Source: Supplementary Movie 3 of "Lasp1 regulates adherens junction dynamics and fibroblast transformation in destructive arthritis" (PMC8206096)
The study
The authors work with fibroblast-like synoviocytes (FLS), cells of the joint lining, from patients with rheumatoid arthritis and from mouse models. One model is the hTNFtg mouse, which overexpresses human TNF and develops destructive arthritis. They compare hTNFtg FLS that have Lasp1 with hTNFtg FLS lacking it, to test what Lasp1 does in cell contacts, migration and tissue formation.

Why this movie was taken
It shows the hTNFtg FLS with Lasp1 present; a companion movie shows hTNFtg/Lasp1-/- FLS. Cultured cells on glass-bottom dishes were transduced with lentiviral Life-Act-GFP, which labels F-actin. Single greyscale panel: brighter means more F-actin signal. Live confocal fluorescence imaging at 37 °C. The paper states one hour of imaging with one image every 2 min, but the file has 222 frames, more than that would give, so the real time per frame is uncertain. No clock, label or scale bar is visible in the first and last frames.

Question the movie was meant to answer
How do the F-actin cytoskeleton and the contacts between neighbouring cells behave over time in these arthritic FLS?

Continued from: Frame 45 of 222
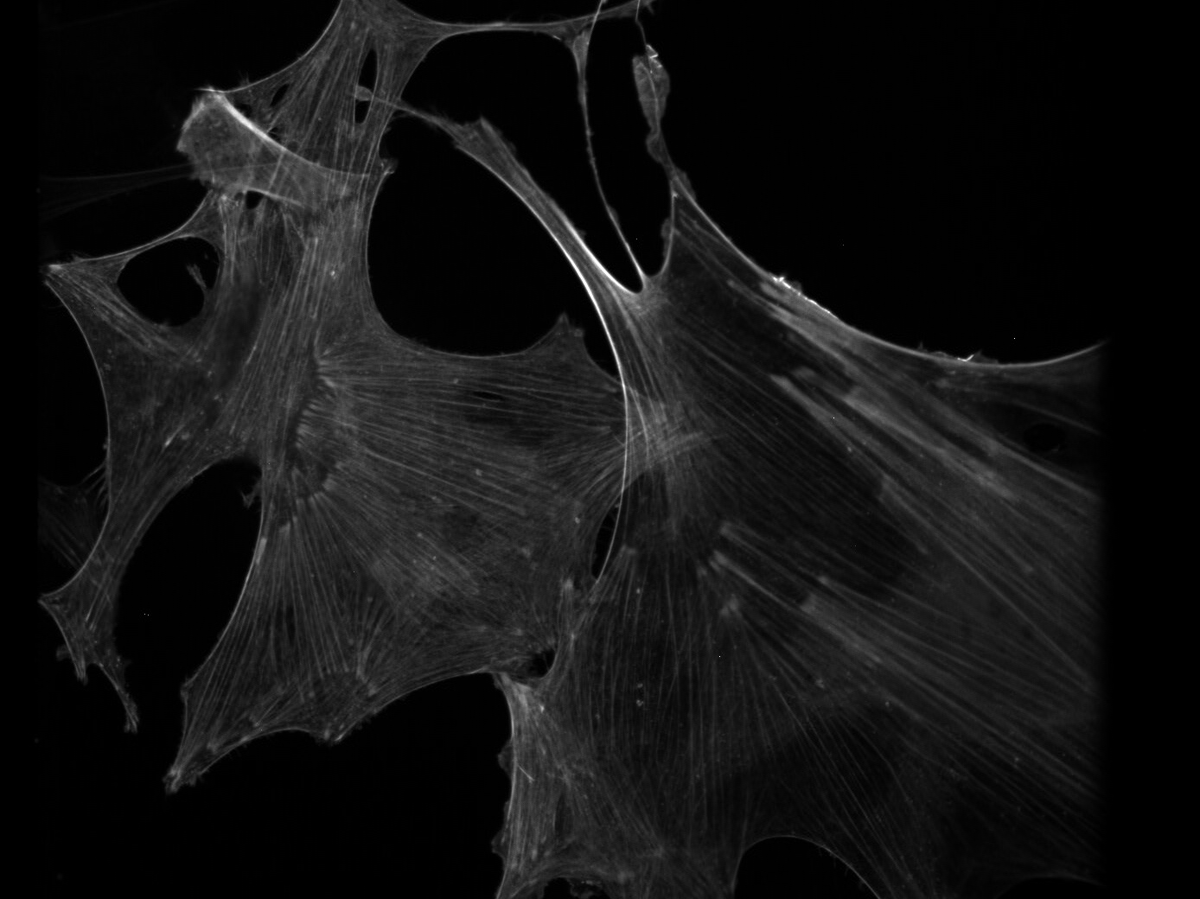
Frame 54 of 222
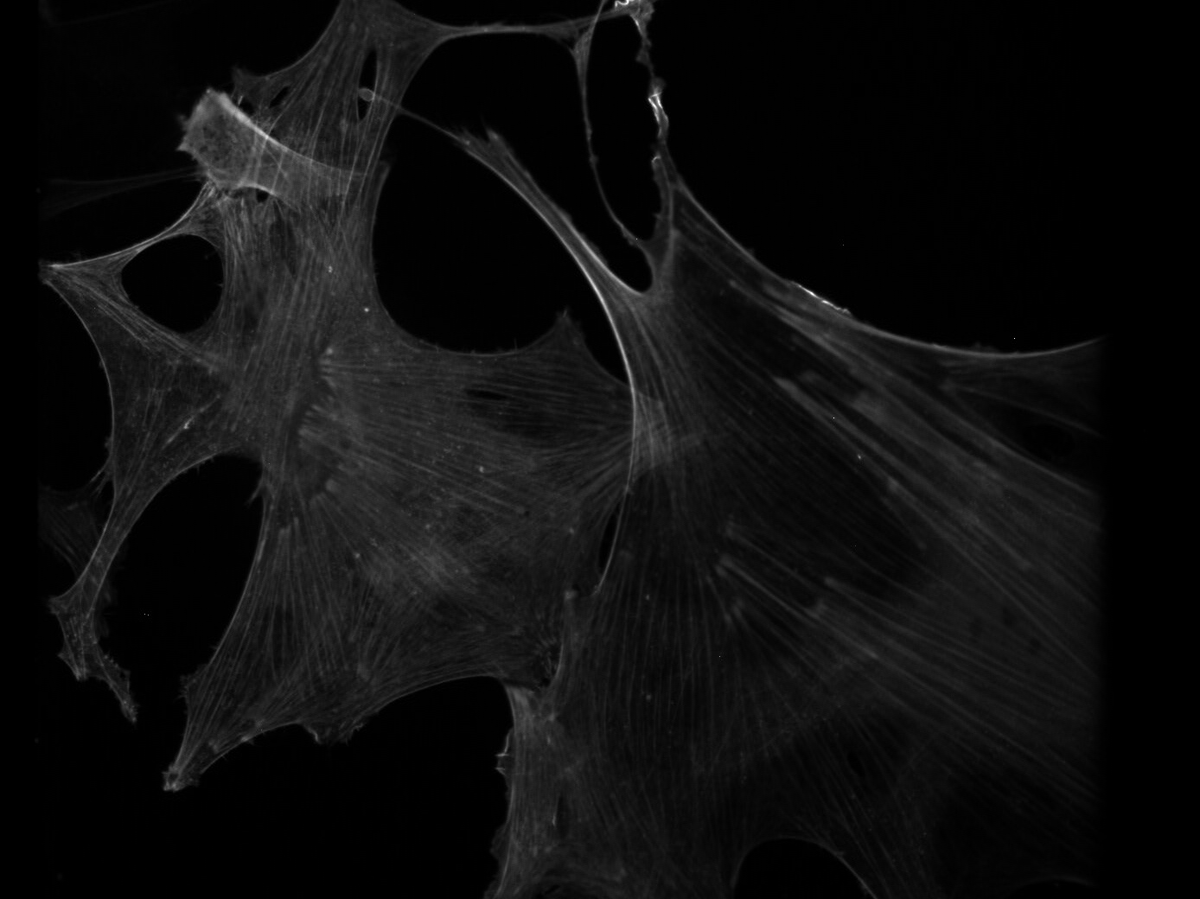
The right-hand synoviocyte is slackening one of its tethers while it keeps drawing in. The thin inner strand, nearly straight before, bows toward the outer strand, and its root climbs out of the saddle onto that strand's flank. This happens gradually, mostly in the second half of the interval, so the strand probably lost tension and is being merged into the outer strand as the margin remodels, rather than snapping. The arm's tip over its neighbour also thins to a thread, consistent with retraction from a lasting attachment.

Veils on the free edge and outer strand spread and crumple into Life-Act-rich crests several more times, while the arc beneath keeps creeping outward. The lasting gain is therefore in the arc itself, probably from slow spreading of the adherent sheet behind it or a changing pull on its end anchors, not from any veil that is kept.

At the contact, the border slips slightly farther from the left cell and the slit persists, yet the lower notch largely fills with fine actin, by sealing or overlap. The small upper-left cell keeps its spread form. Overall dimming, including the bright border, probably reflects focus, so I don't read it as lost stress fibres.

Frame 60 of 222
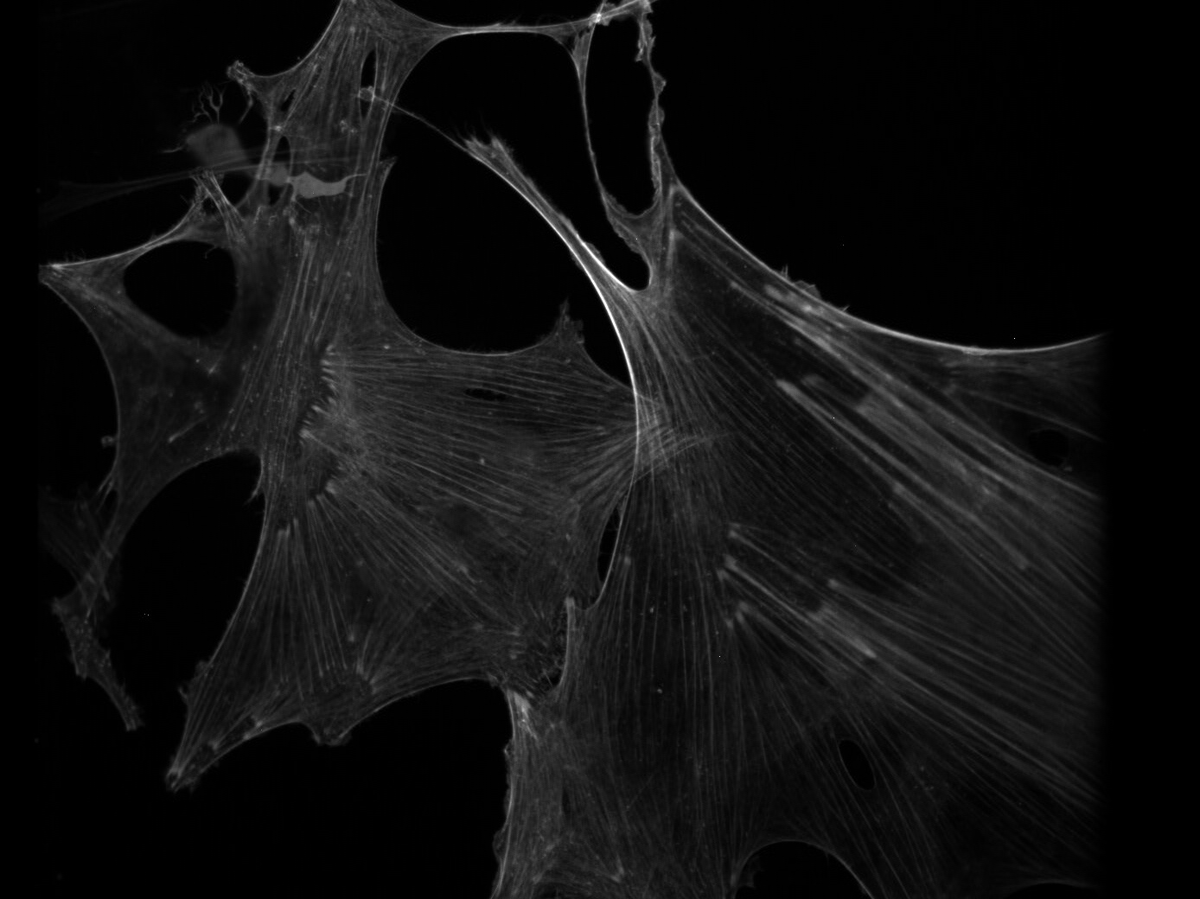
The small upper-left synoviocyte abruptly loses its spread form. After holding its shape for most of the interval, it collapses in one frame. Its broad body and curved actin margins are gone, replaced by smooth, fibre-free bodies: a bright, tapered one lying over its larger neighbour, a small one beside it, and a dimmer, round one where its rear lay, with fine branched threads fanning out beyond. The threads resemble retraction fibres, which still-attached membrane leaves when a cell pulls in, so adhesion probably failed under tension and the cell rounded up, breaking or pinching into lobes. Death or rupture is also possible. The neighbour beneath shows gaps and separated strands around the site, so its margin may have been tugged or uncovered.

Elsewhere the sheet stays tethered. The right-hand cell's slack inner strand broadens at its root, supporting merger with the outer strand, and its free-edge arc keeps creeping outward. Stress fibres sharpen gradually in place, largely through focus, which also makes the comb's openings distinct again, so the sealing I suggested is doubtful. The slit persists.

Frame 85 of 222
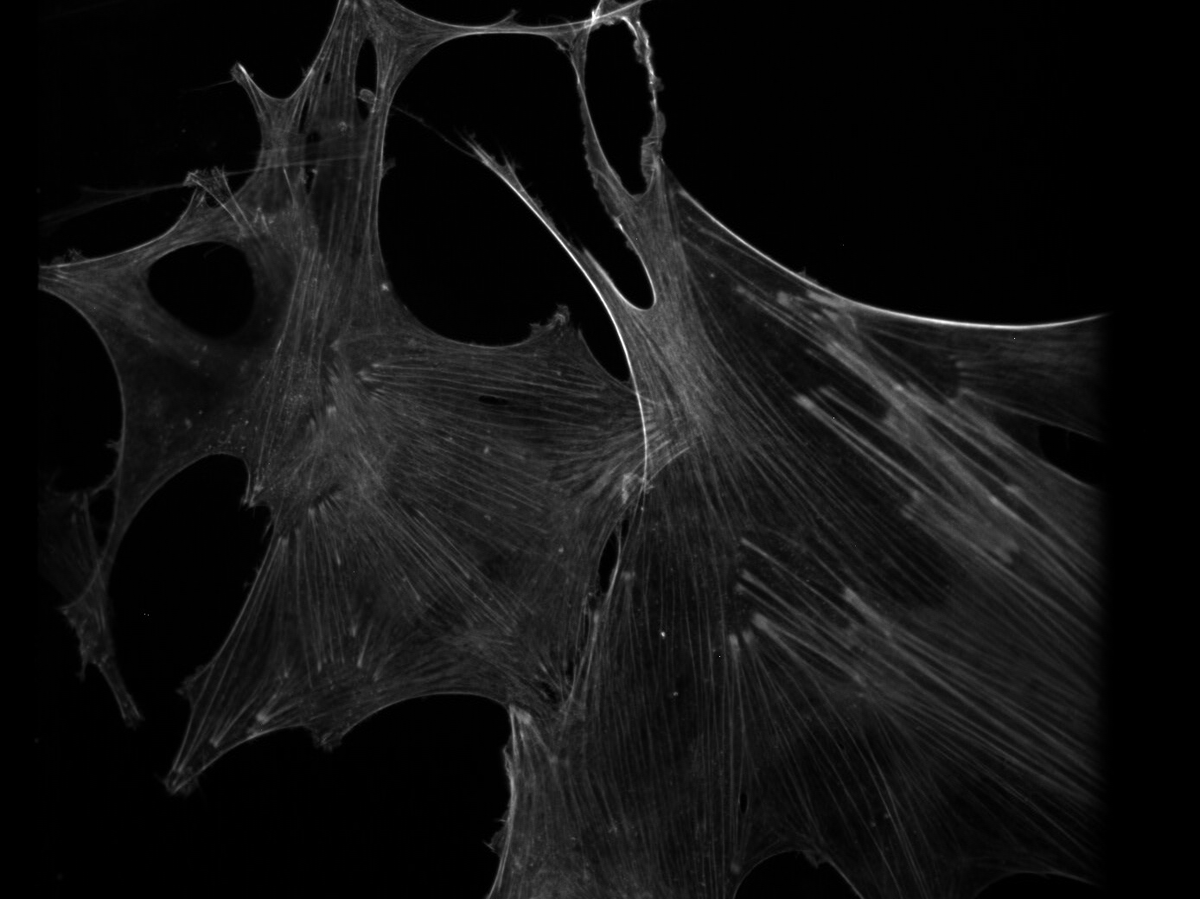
The synoviocytes clear the collapsed cell and keep remodelling their contacts. The cell's smooth remains round up and fade together within a few frames, as expected if they lift away from the glass, while its branched threads break into beads, supporting their reading as abandoned retraction fibres. The cell has therefore probably detached or died, and the larger neighbour beneath keeps its stress fibres.

Where the left cell adjoins this larger neighbour, the serrated row of bundle ends gradually loses its dark gaps and fibres cover the seam, through junction sealing, overlap or loss of the adhesions that made the row. At the right-hand contact, slit and comb first gape into a ragged chain of openings around frame 70. The upper end is then covered as a ruffle forms below the tongue, and the comb narrows, though both stay partly open. A small oval opening in the right-hand cell also closes.

That cell still contracts: its saddle deepens, its blunt bundle ends slide inward, and fibres just behind the contact are swept deeper into the cell and pack together below the saddle. The space between its strands fills from the base as the inner strand merges. Meanwhile its free-edge arc keeps advancing outward, now well past the reach of the earlier collapsing veils.

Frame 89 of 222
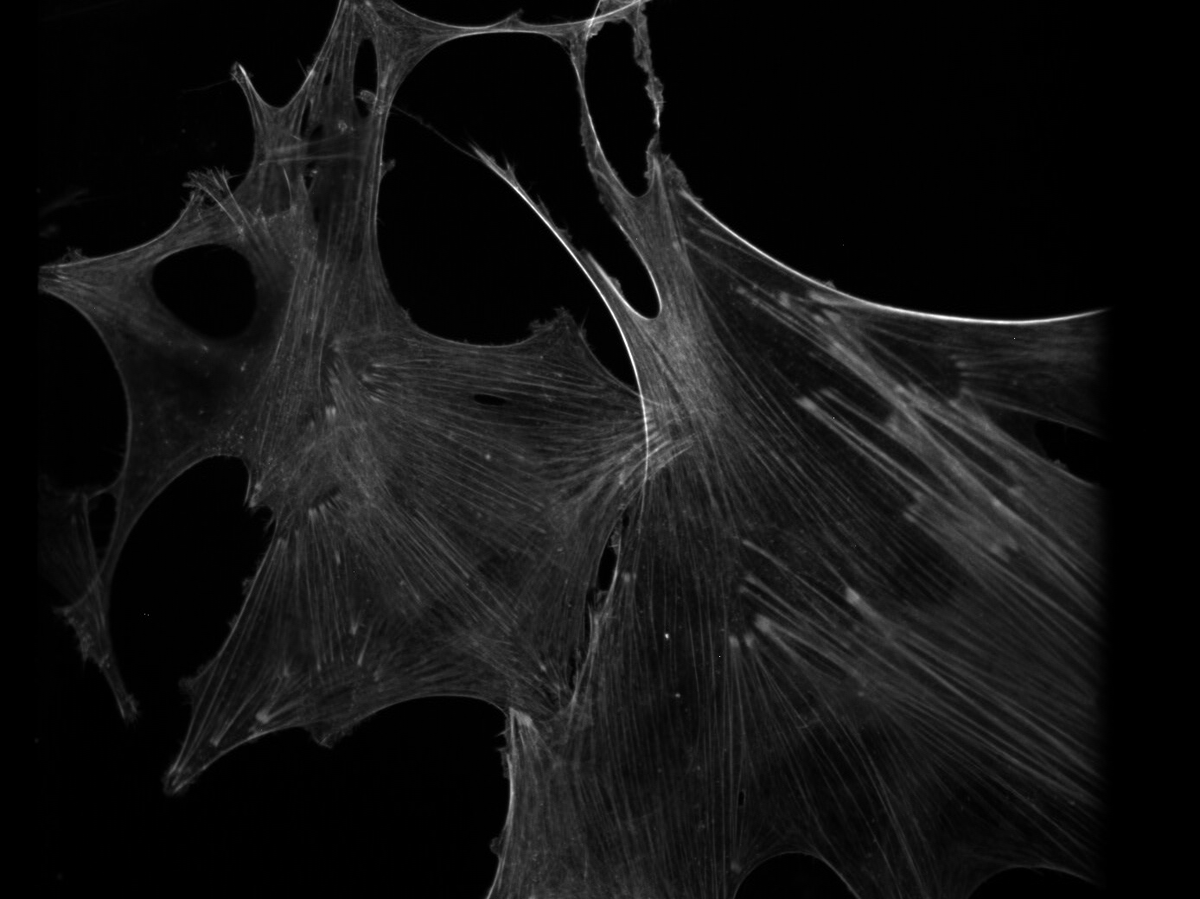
The left synoviocyte probes across the contact without securing it. The ruffle below its tongue spreads into a Life-Act-positive loop, then fades within a couple of frames, leaving the tongue's bundle ends across the neighbour's stiff border. The loop was probably a branched-actin fold on the upper surface, perhaps a dorsal or macropinocytic ruffle; a single actin label can't tell them apart, or even say for certain which cell made it. The slit remains open, with ragged actin along its sides, so the ruffle was not lasting closure, and the shortening I described before was at least partly transient cover.

The right-hand cell also swaps its protrusions: ruffled membrane on the outer strand thins, while a new spiky veil emerges beside that strand's base by the end. Its saddle deepens slightly and the free-edge arc keeps a small outward gain, while stress fibres and bundle ends otherwise hold, so the contractile framework is still changing far more slowly than the ruffles.

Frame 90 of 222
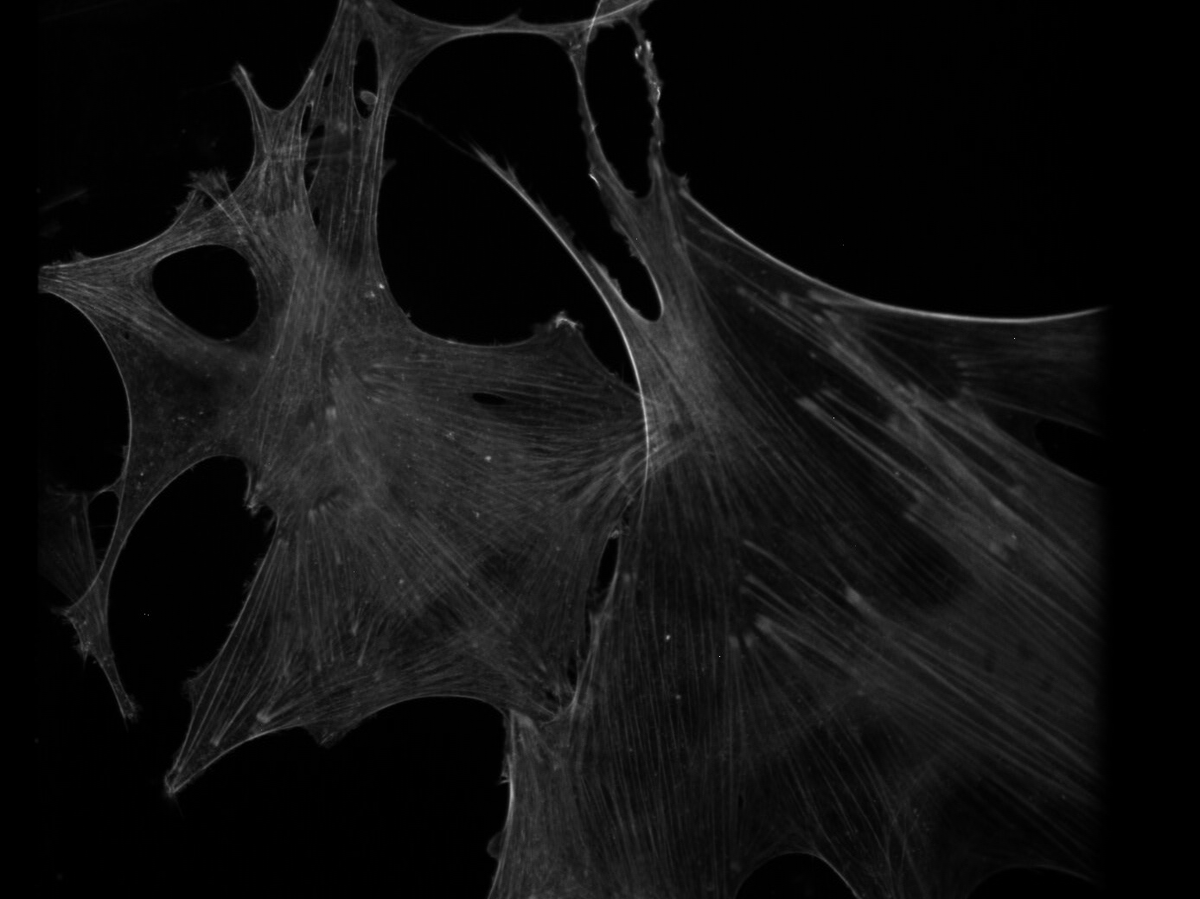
The synoviocytes keep their contractile framework unchanged in this single step, while the thin protrusions on their edges fold up. On the right-hand cell, the spiky veil that had just emerged beside the outer strand's base shrinks to a small spur. The ragged membrane along that strand condenses into a few bright, Life-Act-rich beads. A crest also sharpens on the left cell's corner at the central gap. Retrograde actin flow probably folds these weakly adherent sheets upward, as in the earlier collapses, so the new veil was another probe rather than a lasting extension.

Stress fibres soften in place across all the cells, and the stiff arc dims without moving, while scattered puncta appear in the cell bodies. A small focus rise explains this better than loss of actin or tension, and it may exaggerate the raised crests. The saddle, blunt bundle ends, tongue and open slit hold, so the tethering between the cells is unchanged.

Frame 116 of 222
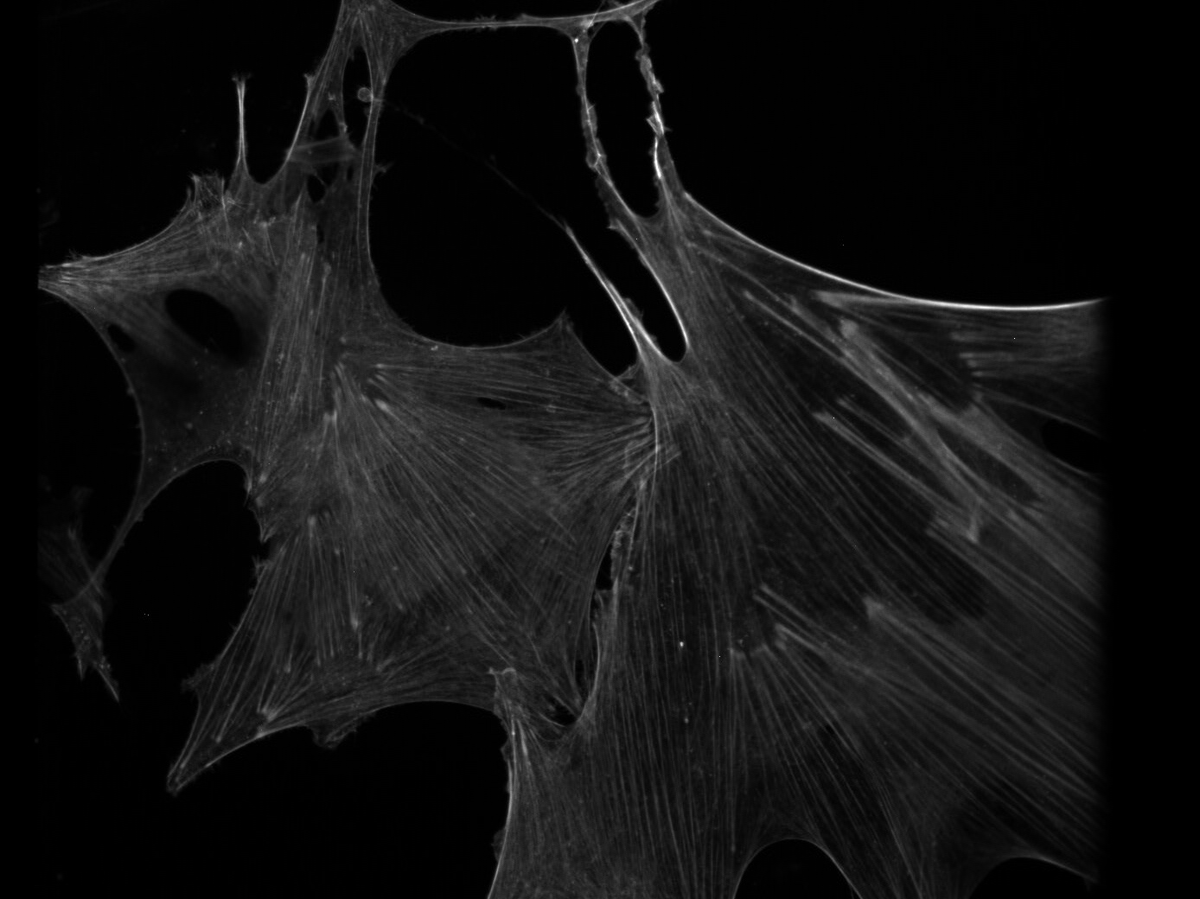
The right-hand synoviocyte is withdrawing its arm over the left cell, as expected if myosin contraction overcomes the arm's anchorage. The saddle sinks quickly at first, then holds, while the arm narrows and its tip later retreats along a fine, beaded thread, probably a retraction fibre still attached. The Life-Act-rich fibres packed below the saddle spread into a looser fan, so the load path is probably being rebuilt. Blunt bundle ends slide deeper, and the free-edge arc gains slightly outward. The space between the two upper strands lengthens again at its base, so the merger I described has stopped or partly reversed.

The left-hand cells also remodel: the large oval hole shrinks behind a thin, actin-poor veil, while a nearby upward process thins to a single strand.

At the contact, the tongue persists and ragged actin narrows the slit without sealing it. Below, a ruffled corner climbs over the left cell's lower margin, suggesting overlap rather than a settled junction. Sharper stress fibres are probably largely focal.

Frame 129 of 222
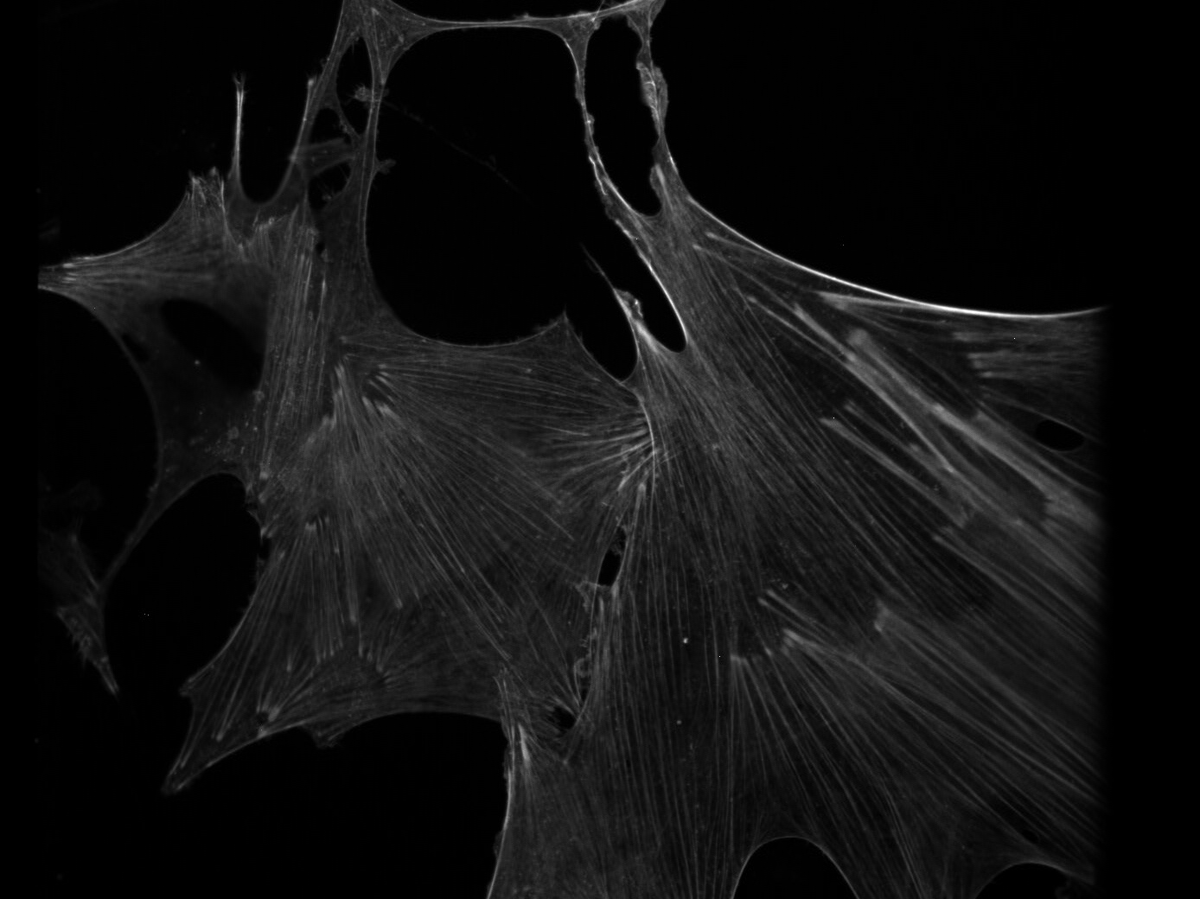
The right-hand synoviocyte loses one of its anchors. Its arm, already shortening, frays into fine threads and keeps retreating quickly until about frame 122, then stops abruptly as a stub whose folded, Life-Act-rich tip persists. A faint thread remains beyond it, and the isolated far piece of the old beaded thread stays behind, as expected if distal attachments gave way one after another under myosin tension and left retraction fibres. The saddle stops sinking and fills slightly, probably because the released arm no longer holds it in its old shape.

The free-edge arc creeps inward as the arm retracts and for a few frames afterwards, so part of the outward gain I called lasting is being reversed. Load may have shifted to this edge as the arm let go, though timing alone doesn't prove a link. Upper blunt bundle ends slide deeper.

The cells nevertheless stay joined: the tongue's bundle ends still meet the neighbour's border, and ruffled actin covers the slit's lower part while its upper opening stays clear. The leftmost cell's concave outer margin also draws inward.

